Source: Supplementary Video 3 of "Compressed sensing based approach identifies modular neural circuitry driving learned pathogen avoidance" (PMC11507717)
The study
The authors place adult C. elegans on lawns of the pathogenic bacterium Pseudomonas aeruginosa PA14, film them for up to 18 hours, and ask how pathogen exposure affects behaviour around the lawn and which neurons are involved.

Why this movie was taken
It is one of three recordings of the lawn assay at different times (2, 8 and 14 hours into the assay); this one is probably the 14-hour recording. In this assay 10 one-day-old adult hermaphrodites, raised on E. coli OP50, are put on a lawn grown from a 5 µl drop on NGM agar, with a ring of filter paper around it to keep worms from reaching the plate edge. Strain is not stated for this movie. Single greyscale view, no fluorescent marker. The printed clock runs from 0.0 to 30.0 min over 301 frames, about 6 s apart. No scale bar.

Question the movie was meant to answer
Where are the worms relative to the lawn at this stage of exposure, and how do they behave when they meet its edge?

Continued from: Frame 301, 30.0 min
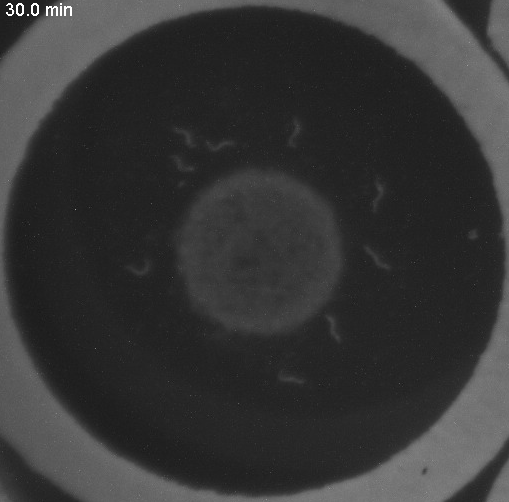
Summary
*C. elegans* must weigh PA14 as food against PA14 as a pathogen. In other work, infection with intestinal bloating, chemosensory cues and learned aversion gradually override attraction (PMC6884406). Here avoidance was established from the start: nine worms had most or all of the body outside the lawn at 0.0 min, and eight or nine stayed visible outside throughout.

They did not simply flee. Most lingered within a few body lengths of the lawn, bending, reversing and making short runs toward or away from it. One worm entered by 0.9 min and began to emerge at 2.7 min. Another entered by 19.0–19.1 min and re-emerged from 19.5 min. Both stayed in the rim of the lawn. Each exit led to outward travel, one touching or almost touching the paper at 6.1–6.3 min and the other coming close to it by 22.1 min. Both leavers later came back lawnward, so escape was temporary. Other approaches ended at or just short of the margin, notably at 17.0–17.5 and 29.4–29.6 min. By 30.0 min all nine visible worms were outside, within about two body lengths.

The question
The movie answers where the worms are clearly, and how they behave at the edge only partly. They occupy bare agar near the lawn, their bodies typically centred a little over one body length from the edge, with occasional excursions to the paper (0.0, 6.0, 16.7, 22.1 and 30.0 min).

Near the margin they mostly wait, probe or turn away, usually before visible contact (17.0–17.5, 21.0 min) and at least once on reaching the edge (29.4–29.6 min). One tip can also rest at the edge for minutes without entry (about 10–16 min). Crossing is possible but brief (0.5–3.2 and 18.5–20.4 min).

Recordings of what appears to be the same plate at 2 and 8 hours show the change. At 2 hours almost every visible worm is inside, and the one seen leaving soon returns. At 8 hours the worms are divided, and by the end most of those outside have a tip in or at the edge. Here fewer than one of nine, on average, is at the edge at any moment. The progression is from occupancy to straddling to holding off.

Head and tail, exact contact and feeding are unresolved. Worms inside the lawn are visible in the earlier recordings, so a hidden tenth worm is unlikely; it remains unaccounted for. Without a harmless-lawn control, the series cannot show that PA14 caused the change or identify neurons.

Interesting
1. Turning at or before contact. Worms repeatedly stopped or turned within about half a body length of the lawn, unlike the edge-straddling at 8 hours. They may sense odour, carbon dioxide, nitric oxide or diffusing metabolites. Confidence is moderate for the pattern, low for the cause. Higher-resolution head tracking around PA14, metabolite-deficient PA14 and OP50, with ASJ- or AWB-defective worms, would test it.

2. Brief visits, then excursions. The two visitors were wholly inside for just under two minutes and about 25 s, perhaps sampling before rejection. Each could be followed continuously, so entry and exit belong to the same animal. Confidence is low that sampling prompts departure, with only two visits. Pharyngeal-pumping recordings would show whether they feed and whether ingestion prompts departure.

3. Preserved fast crawling in bursts. Worms mostly crawled at about half a body length per minute but sometimes covered a body length in about 10 s after sharp bends, including one run partly toward the lawn (26.8–27.3 min). Most deep coils opened within about 12 s, though one was held for half a minute (13.8–14.3 min). This suggests switching between local search and roaming more than simple weakness. Confidence is moderate for the bursts, low for a state switch. Long tracking with AIB or AVA calcium imaging, plus bacterial-load measurements, would separate circuit state from sickness.

